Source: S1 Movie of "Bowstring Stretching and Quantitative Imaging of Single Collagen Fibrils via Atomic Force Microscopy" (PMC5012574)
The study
The authors pull single collagen fibrils, extracted from the common digital extensor tendon of a 24–36 month old steer, with an atomic force microscope (AFM) tip, and later image their structure. Fibrils were dried onto glass, fixed at intervals with epoxy strips, then rehydrated in PBS.

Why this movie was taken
It documents one tensile test. Single-panel, label-free differential interference contrast (DIC) view, 100X objective. The thin dark line is the fibril segment, running between two epoxy strips (top and bottom), about 50 µm apart. The AFM tip is pressed on the glass near the segment's midpoint and stays still while the stage moves underneath at 1 µm/s, for loading and unloading. The protocol is a 3–4% preconditioning cycle, for most segments followed by a pull to a target strain of 5–18%; this segment's target is not given. Recorded at 1 frame/s; no clock is printed, and the corner bar is labelled in pixels. The mouse cursor is from the screen.

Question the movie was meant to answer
How do the fibril's shape and position change as the stage moves relative to the tip, and what state is it in at the end?

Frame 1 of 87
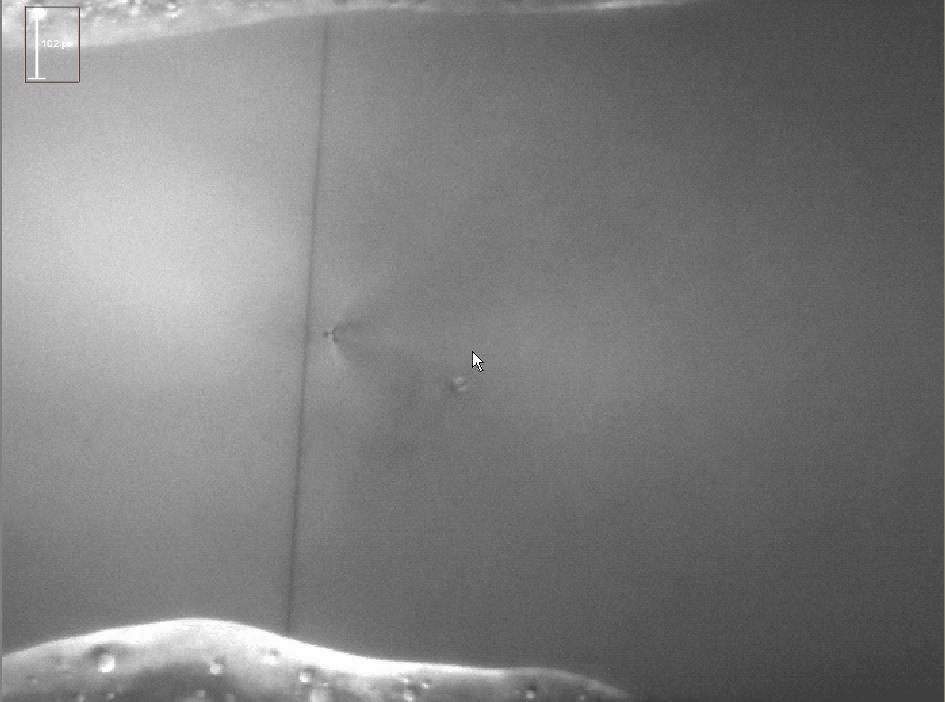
A single type I collagen-rich fibril, the basic load-bearing cable of tendon, spans the gap between two epoxy strips that clamp its ends. From other work, such a fibril consists of triple-helical molecules about 300 nm long, staggered by about 67 nm and joined near their ends by covalent cross-links. In this extensor tendon, which positions the limb rather than storing energy, the links are mainly divalent and are thought to limit molecular sliding less than the trivalent links of energy-storing tendons [PMC5849720]. In the tendon, fibrils carry muscle force along their length: as load rises, molecular kinks straighten, then helices stretch and molecules slide past one another until cross-links hold them or the structure yields. There are no living cells here to repair it, so any lasting change would come from the molecular assembly itself.

The AFM tip will push the fibril sideways near its middle, bending it into a V like a drawn bowstring. With both ends held, the added path length becomes axial strain, and unloading tests whether the fibril recovers its length.

For now the fibril is intact and apparently unloaded: it runs straight from anchor to anchor, with no kink or visible slack, and the tip sits beside it across a gap of roughly 2 µm. Straightness alone cannot exclude a small pretension, and the 67 nm banding is below optical resolution.

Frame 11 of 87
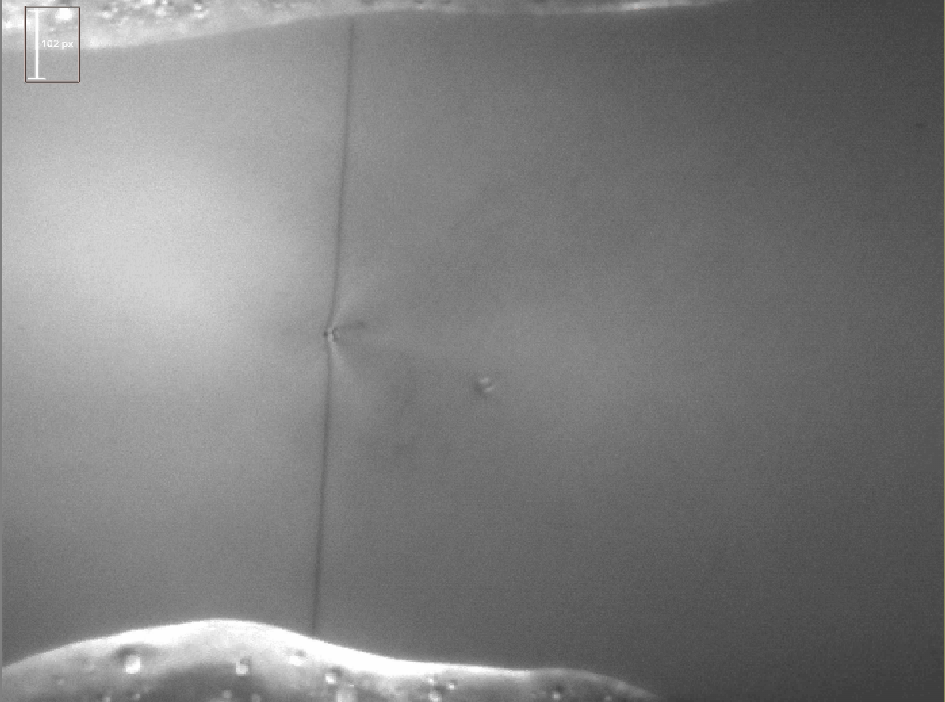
The fibril has just met the tip and is starting to bear a sideways load. It sat still at first. Then, in the last three seconds, both epoxy anchors and the fibril moved together about 2 µm, closing the gap. Scaled to a 50 µm segment this is about 0.7 µm/s, somewhat under the nominal 1 µm/s, so absolute distances here are approximate while strains, being ratios, are not affected. The tip now holds back the middle, and the fibril shows a faint kink there while its ends stay clamped.

This first bend costs the collagen almost no stretch. Added path length grows roughly with the square of deflection, so a sub-micrometre offset over about 25 µm per half gives only a few hundredths of a percent strain or less. Any extension is probably taken up by straightening of residual molecular kinks, with little sliding between molecules and their cross-links unstrained.

The bend looks most marked just beside the tip. That might reflect a little slack, or friction or adhesion to the glass keeping the arms from swinging freely, but the kink is too small to tell. The fibril remains continuous and anchored.

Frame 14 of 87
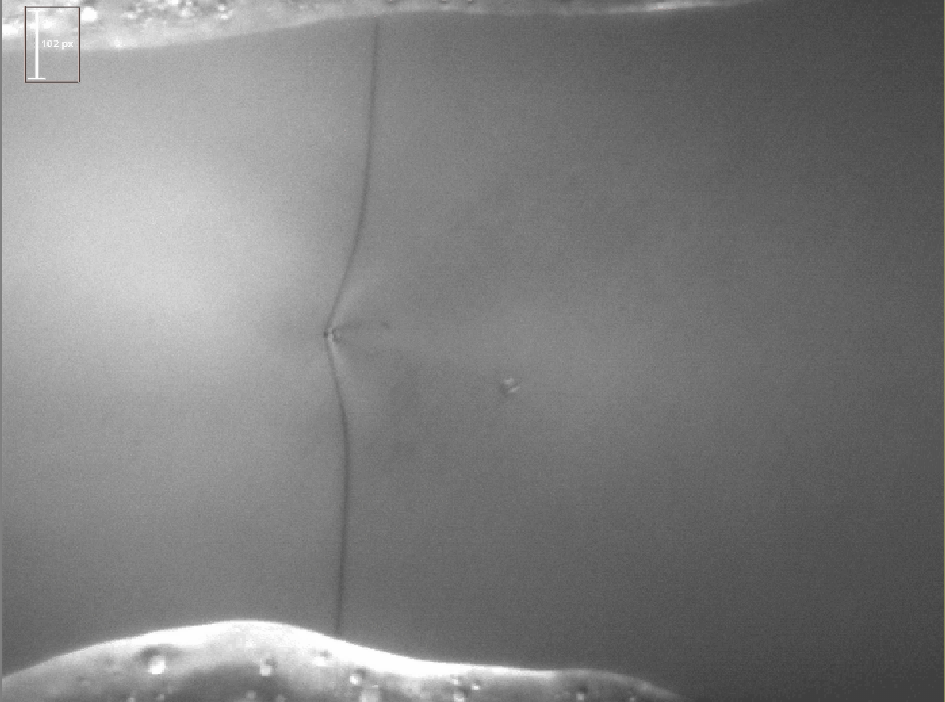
The fibril is now being drawn into a bow, but its arms are not yet straight: the pull from the tip is still mostly bending the middle. The anchors moved steadily about 2 µm in three seconds while the tip held the contact point, raising the deflection there from about 0.3 to 2.3 µm.

The bend has spread along the fibril, reaching roughly 10 µm either side of the tip. Beyond it, both arms keep close to their original line and travel with the glass. A taut, free fibril would form a sharp V, so this strengthens the earlier idea of adhesion or friction, with the collagen probably peeling off the glass outward from the tip. A slack fibril held curved by its own bending stiffness is not excluded.

The added path is probably about 1% at most, but adhesion could concentrate it near the tip. Molecular straightening could absorb much of this. No break or anchor slip is visible.

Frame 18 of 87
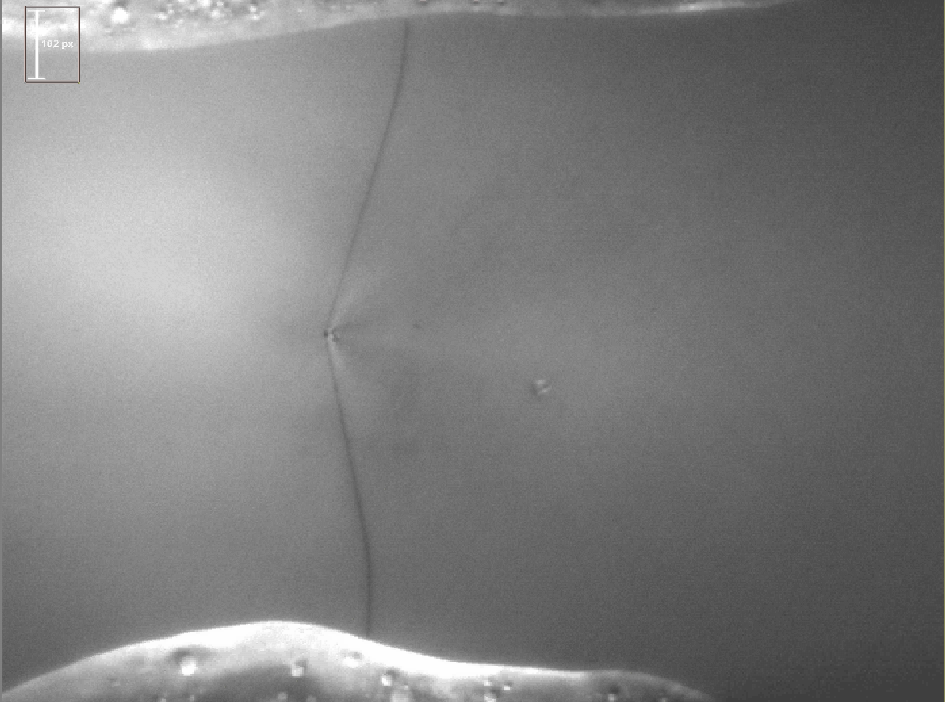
The tip is now stretching more of the collagen, as the bend travels outward and both arms straighten toward the V of a drawn bowstring. The clamped ends advanced steadily, about 2.5 µm over four frames, while the tip held the middle, doubling the deflection to nearly 5 µm. The nearly straight parts of the arms have lengthened to roughly 15 µm on each side, and the remaining curves have retreated toward the anchors.

That outward spread favours peeling from the glass or sliding against friction over slack held by stiffness, since the fibril began straight. The end regions still on their old line are probably adherent and less stretched.

Added path is now about 2% overall, perhaps 3% if confined to the freed middle. From other work, this fits the end of kink straightening and the start of helix stretching and molecular sliding resisted by cross-links. Whether it is reversible awaits unloading; no break or anchor slip is visible.

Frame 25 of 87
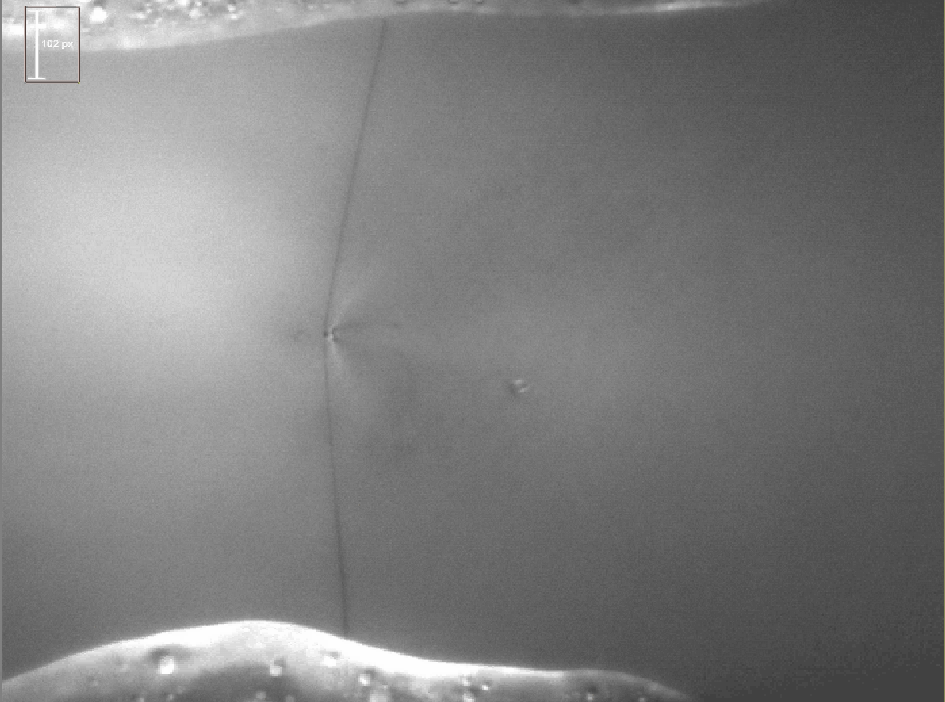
The fibril has passed its peak stretch and is now shortening as the load is removed. The anchors kept advancing for about two seconds, raising the deflection to roughly 6.5 µm, then reversed and came back past the stationary tip, leaving about 3.4 µm. Path length peaked about 3–3.5% above the start and is now about 1%, which suggests this is the preconditioning cycle.

Around the turn, the curved end regions near the anchors straightened, so the remaining adherent collagen probably came free and the strain evened out along the arms. The fibril also became fainter, first beside the tip and then progressively toward the anchors, following the spreading bend. That fits collagen lifting slightly off the glass, although DIC contrast also depends on orientation.

Both arms have since stayed nearly straight while the V flattened, with only a hint of outward bowing. A fibril that kept all its added length would sag here, so the collagen is taking up most of its extension, probably as stretched helices relax and thermal kinks return, with cross-links limiting lasting slip. A small residual elongation could still be hidden; it should show as slack near zero deflection. The fibril remains continuous and anchored.

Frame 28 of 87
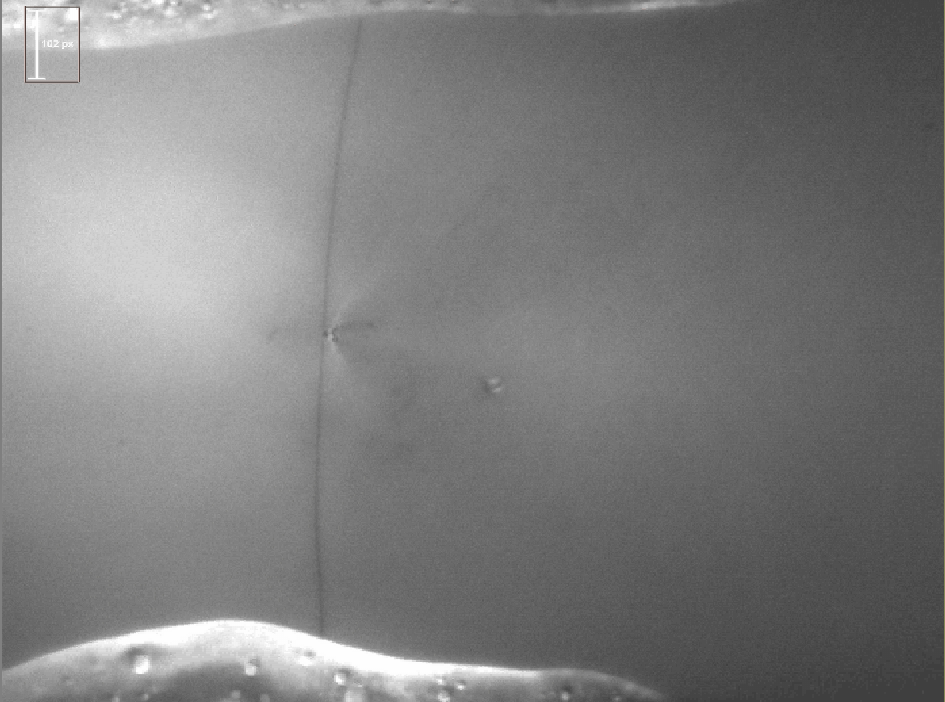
The fibril is going slack: the tip's pull is nearly gone, and the collagen has not drawn completely straight. The clamped ends came back another 2 µm or so, cutting deflection at the tip from about 3.4 to roughly 1.3 µm. The V has become a shallow, rounded bow. Both arms bulge outward by about a third of a micrometre or more, and the lower one lies past the tip, further from the anchor-to-anchor line than a taut arm would.

This is the slack predicted earlier, but it is small, and it grew gradually from a deflection of about 2.7 µm downward. The bow holds only about 0.2–0.3% more path than the straight line, against the 3–3.5% peak, so the assembly has recovered most of its stretch. The remainder is probably slow viscoelastic recovery, with slid molecules and displaced water not yet back in place, or a little lasting slip. Since the arms travel largely with the glass, renewed adhesion or friction could also hold the bow in a fibril of nearly original length. Whether it tightens with rest would help separate these. Both ends remain anchored, and no break is visible.

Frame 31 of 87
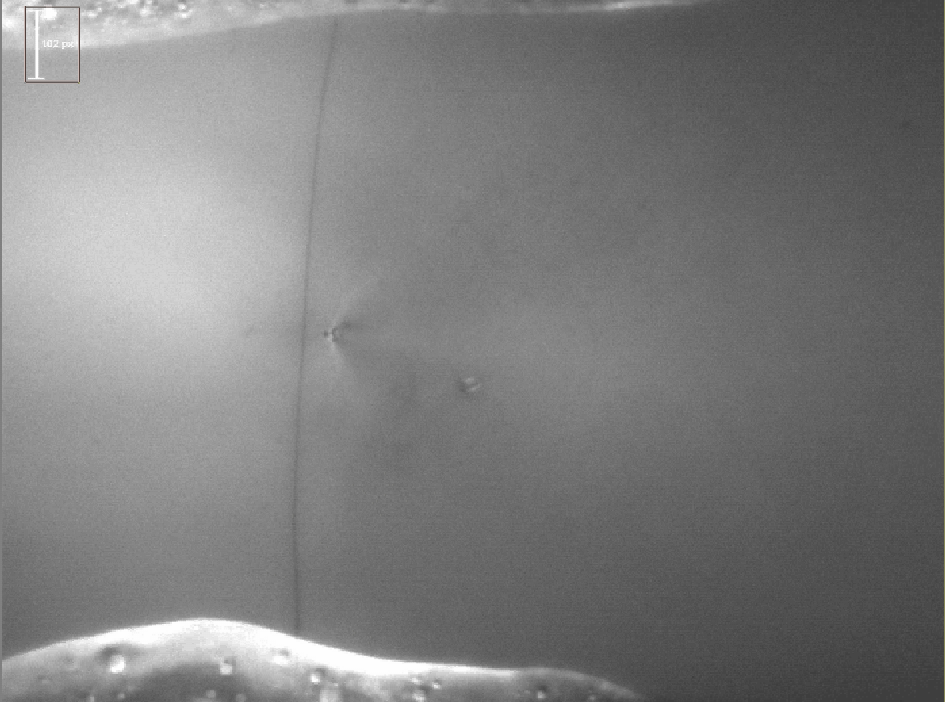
The fibril has left the tip, so its collagen no longer carries the bowstring load. The glass and both anchors came back another 2 µm or so in three seconds, opening a gap of about 2 µm between fibril and tip.

The shallow bow has outlasted the contact, so the tip is not what maintains it. The middle still lies roughly 1 µm from the anchor-to-anchor line, only slightly closer than before, and the arms keep nearly the same curve as they ride with the glass. A taut, free fibril would snap straight within a frame, so any tension left is low or outweighed by adhesion.

The bow holds only about 0.1% extra path, so nearly all the preconditioning stretch has been recovered. The remainder is probably unrecovered molecular sliding, though a fibril stuck to the glass could also hold this shape under slight tension. No break or anchor slip is visible.

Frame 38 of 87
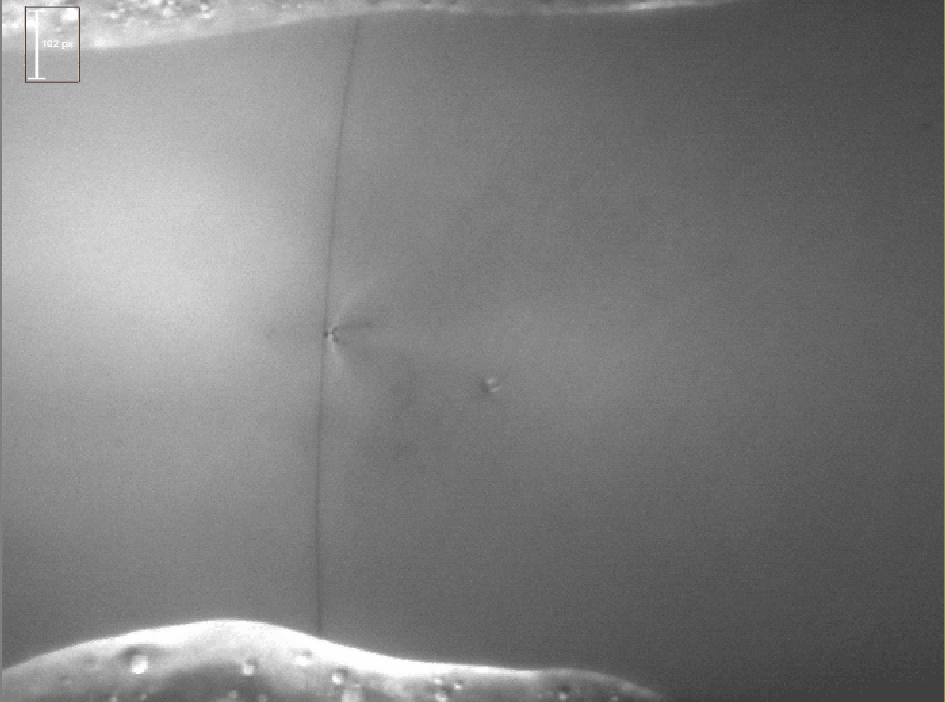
The fibril is being brought back for what is probably the main pull, after a brief rest without load. The anchors retreated about another micrometre, reversed, and then advanced together with the fibril by roughly 2.5 µm. The collagen now lies at or almost against the tip, but shows no new kink there, so little if any stretching has restarted.

The bow stayed essentially unchanged through about seven seconds of rest, the middle still roughly 1 µm off the anchor-to-anchor line. This gives no sign of rapid recovery tightening the fibril. Because the whole curve moved with the glass in both directions without lagging or flapping, adhesion or friction probably holds it, possibly hiding either slight tension or a small residual elongation.

The bow bulges away from the approaching side of the tip, so the anchors are already further forward at this second meeting than at the first. The next pull should first free this shallow curve before loading the molecules strongly.

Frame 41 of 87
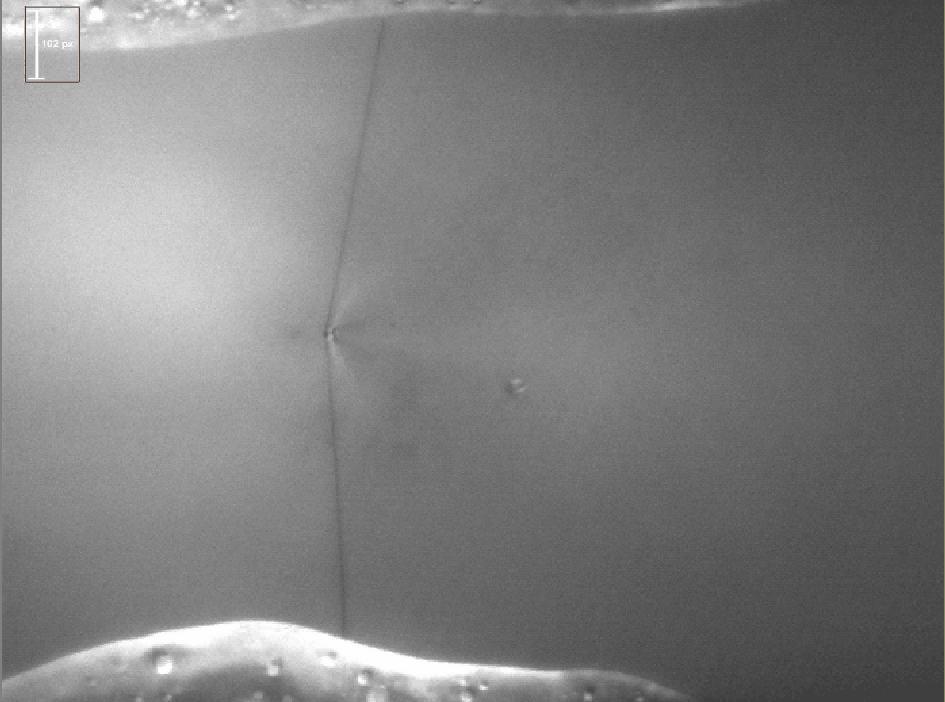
The fibril is being loaded again, and its slack bow is being replaced by a shallow V bent around the tip. Both anchors advanced about 2 µm in three seconds while the tip held the middle, so deflection rose from roughly 1 to just over 3 µm. The lower arm, which had bulged past the tip, swung back to lie close to straight within the first two seconds.

At similar deflection in the first pull, the bend reached only about 10 µm from the tip. Now it extends along nearly the whole of each arm, with only slight curvature left. That suggests preconditioning peeled the fibril loose and any renewed adhesion is weaker, so strain spreads more evenly.

Path length is only about 0.8% above straight, and the bow already held roughly 0.1–0.2%. The collagen is therefore probably still straightening molecular kinks, with little load on its cross-links. No break or anchor slip is visible.

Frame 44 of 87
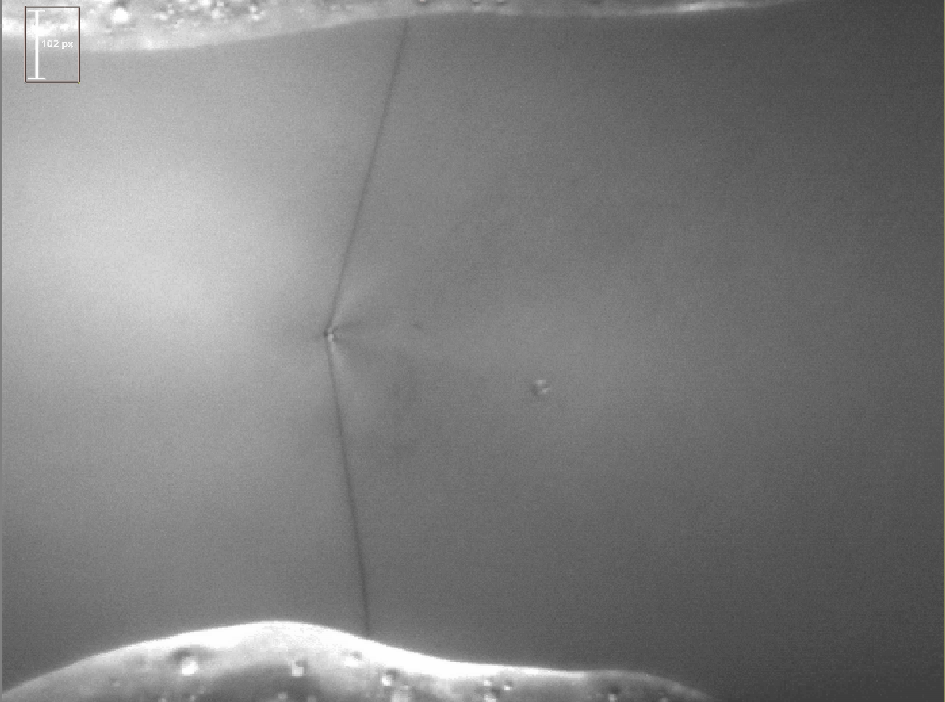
The tip is now stretching the collagen in earnest, with the fibril drawn into a clear V. Both anchors advanced a further 2 µm or so in three steady seconds while the tip held the contact point, raising deflection from about 3 to just over 5 µm.

Added path has risen from about 0.8% to about 2.1% over the straight line, because it grows with the square of deflection. The fibril is probably passing from kink straightening to helix stretching and molecular sliding against cross-links. This is still inside the 3–3.5% reached in preconditioning, so no new damage is expected yet.

Both arms are almost straight. The lower one alone keeps a slight curve, of only about 0.1–0.2 µm and mostly in the last few micrometres before its anchor, where it bends back toward its old direction. The fibril is probably held there by the edge of the epoxy or by leftover adhesion to the glass. No break or anchor slip is visible.

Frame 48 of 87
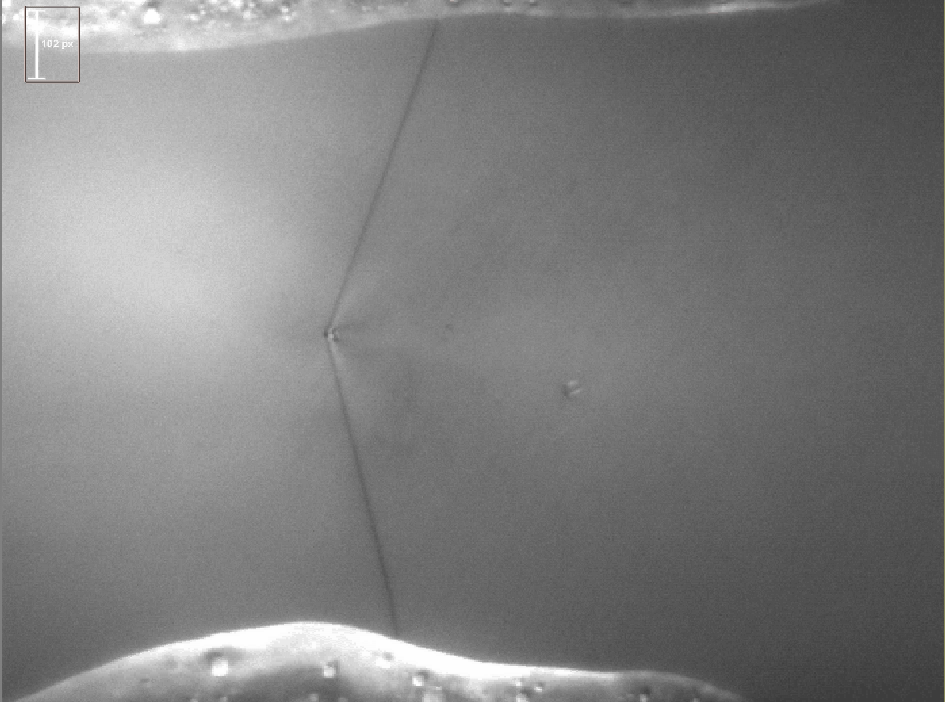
The fibril is now being stretched beyond its preconditioning peak, and its lower clamp is starting to yield. Both anchors advanced a further 2.5 µm or so at a steady pace while the tip held the middle, raising deflection from just over 5 to about 7.5 µm. Added path has more than doubled, to roughly 4.5% against the earlier 3–3.5%, so each new micrometre of stage travel now costs the collagen more strain.

In the last second or two, once the old peak was passed, the point where the fibril leaves the lower epoxy began to lag behind the strip, by a few tenths of a micrometre along its edge. The pull is probably freeing the fibril from the thin outer lip of the glue, so that it pivots deeper inside. This adds a little free length to share the load. The upper exit still travels with its strip.

For fibrils of this tendon, other work points to extension largely by molecular sliding that its divalent cross-links restrain only weakly [PMC5849720]. Some bonds could now be loaded harder than before, but the images cannot show force or molecular damage. The fibril remains continuous.

